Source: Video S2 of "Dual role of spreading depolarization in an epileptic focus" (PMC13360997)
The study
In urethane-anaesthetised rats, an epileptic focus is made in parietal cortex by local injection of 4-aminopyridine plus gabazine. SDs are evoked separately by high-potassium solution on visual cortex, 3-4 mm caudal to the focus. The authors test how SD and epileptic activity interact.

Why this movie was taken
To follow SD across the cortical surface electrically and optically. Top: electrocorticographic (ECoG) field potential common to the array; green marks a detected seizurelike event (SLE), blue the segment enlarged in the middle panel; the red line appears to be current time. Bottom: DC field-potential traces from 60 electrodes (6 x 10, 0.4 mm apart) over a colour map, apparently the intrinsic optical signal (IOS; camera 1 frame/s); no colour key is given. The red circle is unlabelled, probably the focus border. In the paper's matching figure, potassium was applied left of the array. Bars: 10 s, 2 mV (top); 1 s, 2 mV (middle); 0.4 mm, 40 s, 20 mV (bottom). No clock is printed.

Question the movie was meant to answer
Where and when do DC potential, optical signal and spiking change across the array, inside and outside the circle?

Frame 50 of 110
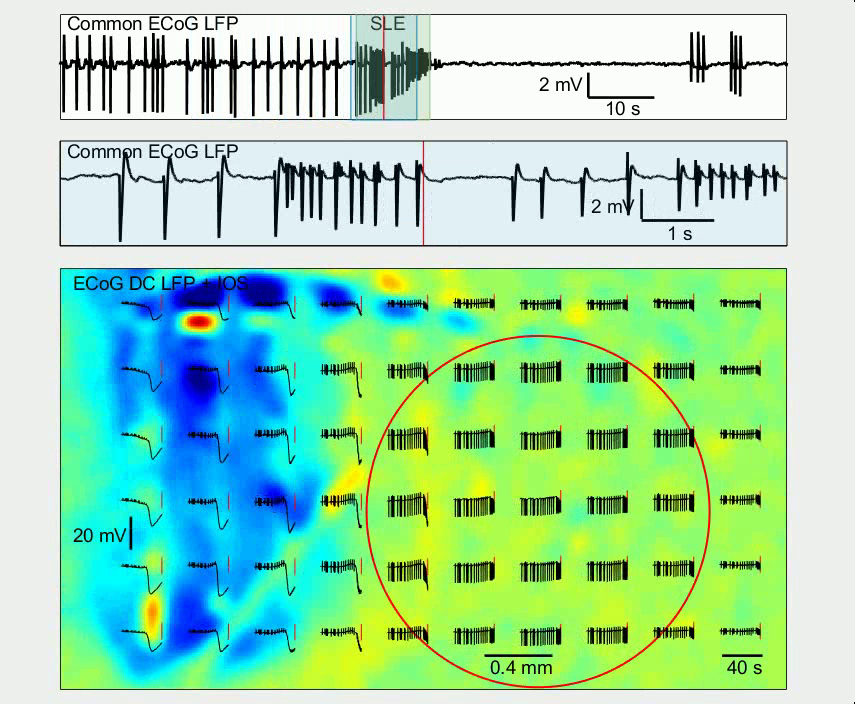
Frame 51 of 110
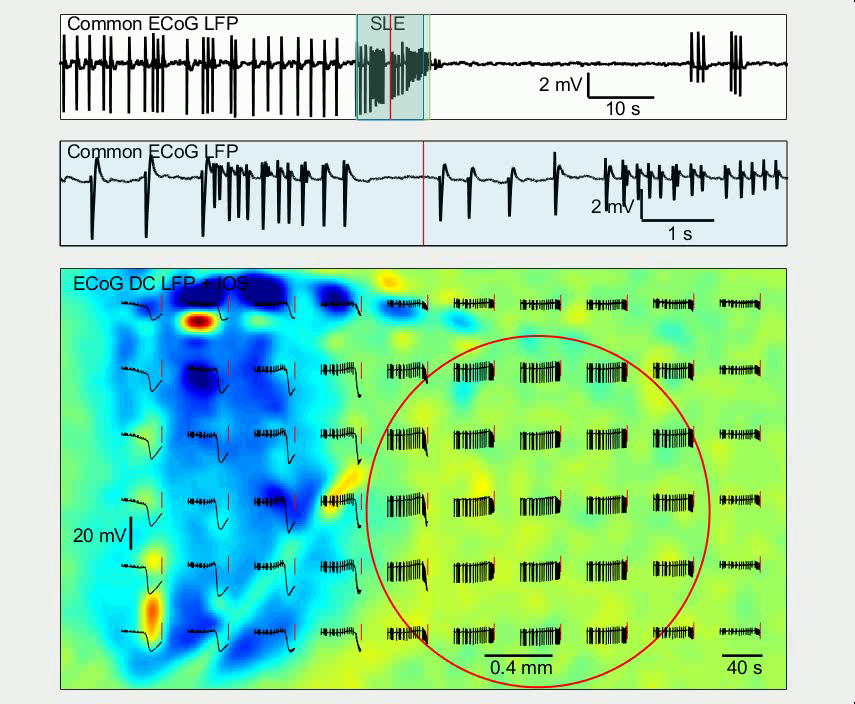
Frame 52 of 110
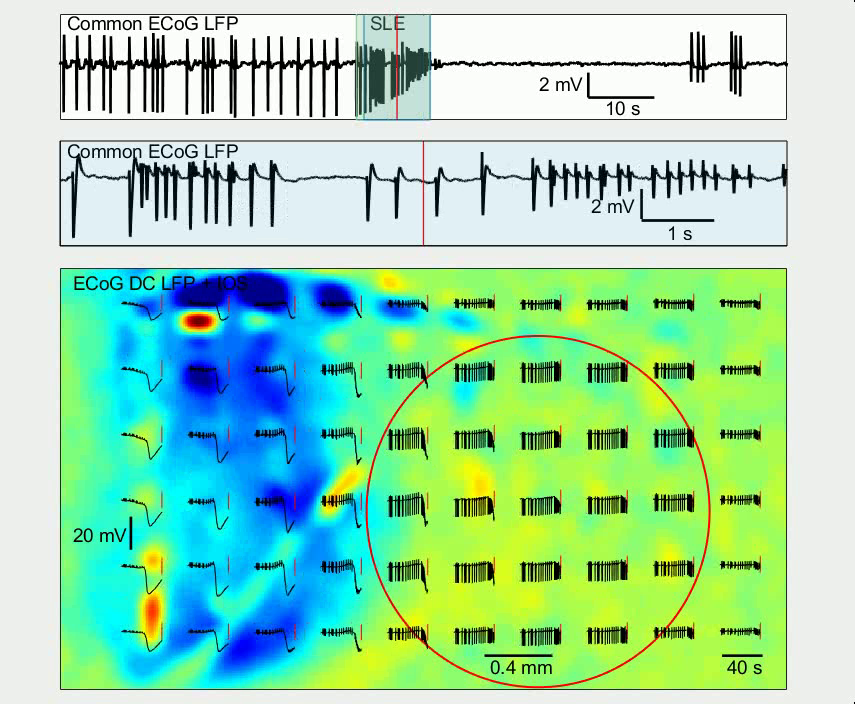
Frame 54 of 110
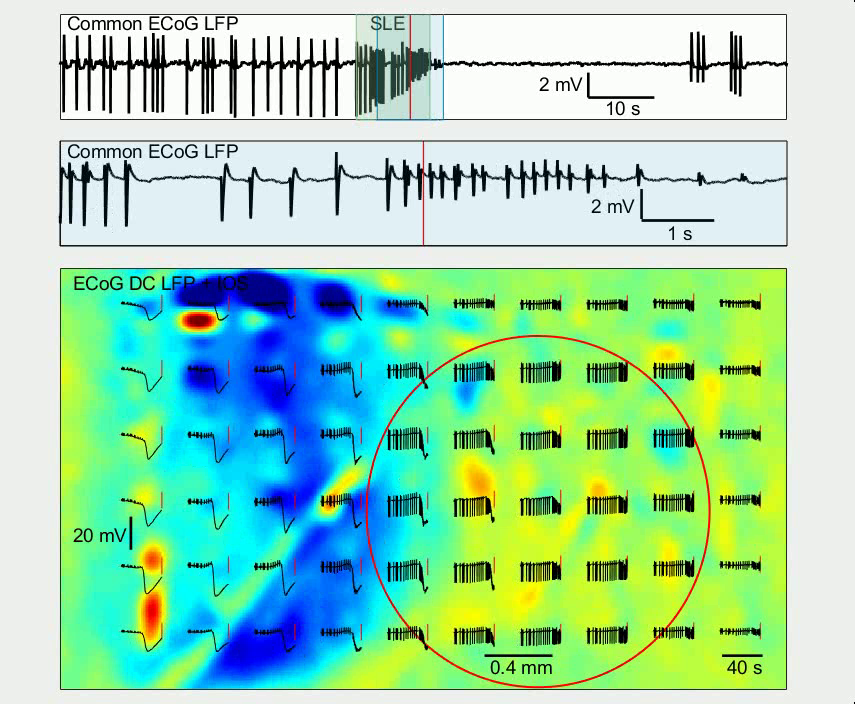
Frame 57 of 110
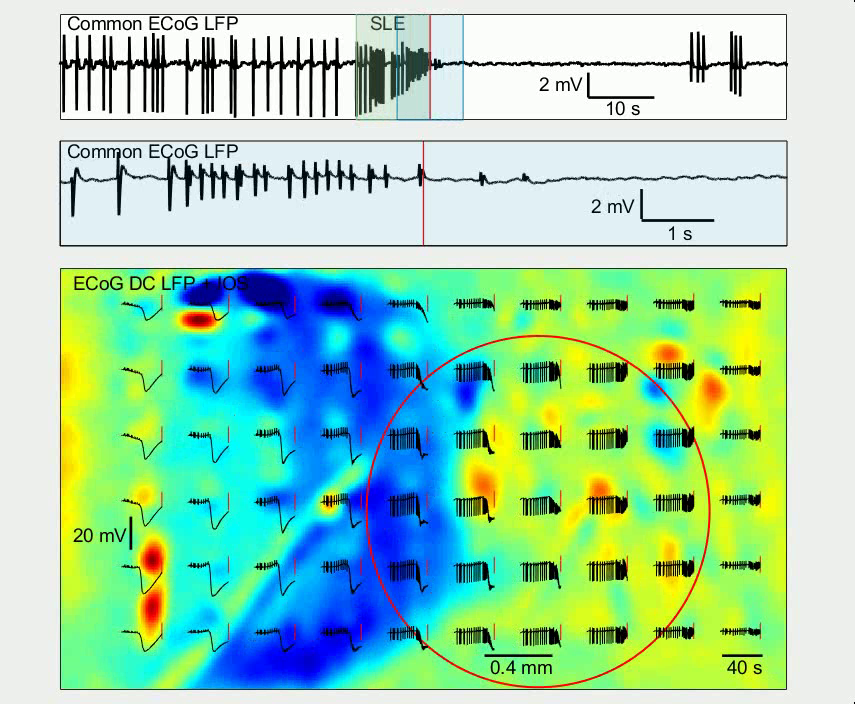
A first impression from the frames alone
Seizure shrinks by loss of territory rather than uniform fatigue. Seen: spikes vanish in the fifth and sixth columns and diminish in the seventh while the eighth and ninth stay near full size. The common spike falls, and the last small discharges occur just before the far edge depolarizes. Inference: the remaining tissue can ignite until too little is left, suggesting a minimum recruitable area for synchronous discharge.

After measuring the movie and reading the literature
Depolarization wave erases seizure territory until discharges fail
In one rat seizure, a depolarization wave crossing the epileptic focus silenced spikes from its near side to its far side, but the far columns also faded before the wave reached them; the paper already describes this as loss of a critical mass of the focus.

A spreading depolarization enters the focus from the left, a seizurelike event begins, and the event then falls silent. The first reader proposed that it shrinks by losing territory, not by uniform fatigue, and that a minimum area is needed. The second idea could not be tested: no movie shows a wave invading only part of the focus. The first came out split.

The gradient is real in this one event. In the main movie, columns 5 and 6 go from over 10 mV at frame 48 to under 2 mV at frame 57, when columns 8 and 9 are still 8.8 and 9.7 mV. Video S3, apparently the same event in finer steps, shows columns 5 to 10 at 4, 17, 49, 70, 86 and 112% of interictal size at frames 243-248. Spike size ranked with local DC in 12 of 12 windows, although both also follow position. Video S1, without a wave, shows steady spikes. Uniform fatigue does not give this pattern.

Against it, 11 of 24 electrodes fell permanently below half size while local DC had changed by less than 5 mV, including 8 of 8 in columns 9 and 10; 13 fell afterwards. The split moves to 8 or 13 of 24 with a stricter or looser cut. In the first fast burst, 47-58% of the lost amplitude was at polarized sites. By the last discharge columns 9 and 10 were at 21 and 20%, with 7 of 24 sites still polarized. All four column 10 sites, and three of four in column 9, crossed -5 mV only after that discharge.

So the remnant weakens before it is invaded. Loss of mutual support would do this; so might refractoriness, changes ahead of the front, or less volume-conducted signal from the silenced core. The cause is untested. Surface traces also miss deep activity: the paper's probes show deep focal spikes persisting under a superficial depolarization.

None of this is new. The paper states that events end when the wave "invades most of the territory of the epileptic focus, suppressing the critical mass of the epileptic network required for an SLE" (repeated). Figure 3 supports it with 24 depolarizations from seven rats, Figure 2 shows spikes surviving only on the far side, and Video S5 maps the shrinking power. Mouse work had already shown induced depolarizations extinguishing focal seizures.

Verdict: spatial loss confirmed in one event; "near full size" only to about frame 57; critical mass plausible, untested here, and the authors' own reading.

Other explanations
1. Fatigue or refractoriness in fast bursts. For: 47-58% of lost amplitude in the first burst was at polarized sites; columns 9 and 10 fade together at the end. Against: column 9 stayed at 96% after that burst and 75% late, when columns 5-6 were silent. About 5% as the main cause of the gradient, about 20% for the final collapse.
2. Pre-SD depolarization or potassium ahead of the front. For: column 9 fades shortly before its DC fall; the paper's template MUA rises 2.9 s before surface SD. Against: column 10 fades while its DC is flat or slightly positive. About 15% for the final collapse.
3. Smaller volume-conducted input from the silenced core. For: spikes are array-wide, column 10 lies outside the circle. Against: column 10 was near 100% after columns 5-6 had gone. About 15% for the final collapse; not separable here.
4. Surface traces overstate silence. Fig 4D shows spikes persisting on deep focal channel 11 while superficial channel 1 spikes invert. True, so surface area is not the whole network; it qualifies every claim here.
5. Display artefact. Unlikely: S2 and S3 agree and S1 is steady.

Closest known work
Nearest: PMC13360997, the source (opened). Same event, same shrinking territory, same critical-mass reading, with group data. Left over: a per-electrode count of amplitude against local DC, from one SLE.
PMC8044138 (opened, passages): KCl-induced SDs penetrating a mouse neocortical focus immediately extinguish epileptiform activity; passages read show no electrode-by-electrode shrinkage.
PMC10676372 (opened, passages): partial superficial SD spares deep generators that volume-conduct to the surface; mainly delta activity, cites the same for epileptiform activity.
PMC10884165 (opened, passages): review of SD ending seizures.
PMC13607438 (abstract in search only): seizures trigger multifocal SD.

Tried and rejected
A check clipped spike depth at 8.5 mV; a check used interictal frames that missed spike peaks and gave impossible values; both replaced by checks. Steepest-fall SD onset was unreliable at some sites (one column 7 site gave frame 186), so counts use DC thresholds of -3, -5 and -8 mV. My earlier statement that the far strip fades 1-3 s before the wave was too uniform and is replaced by per-column crossings. No threshold area could be estimated.

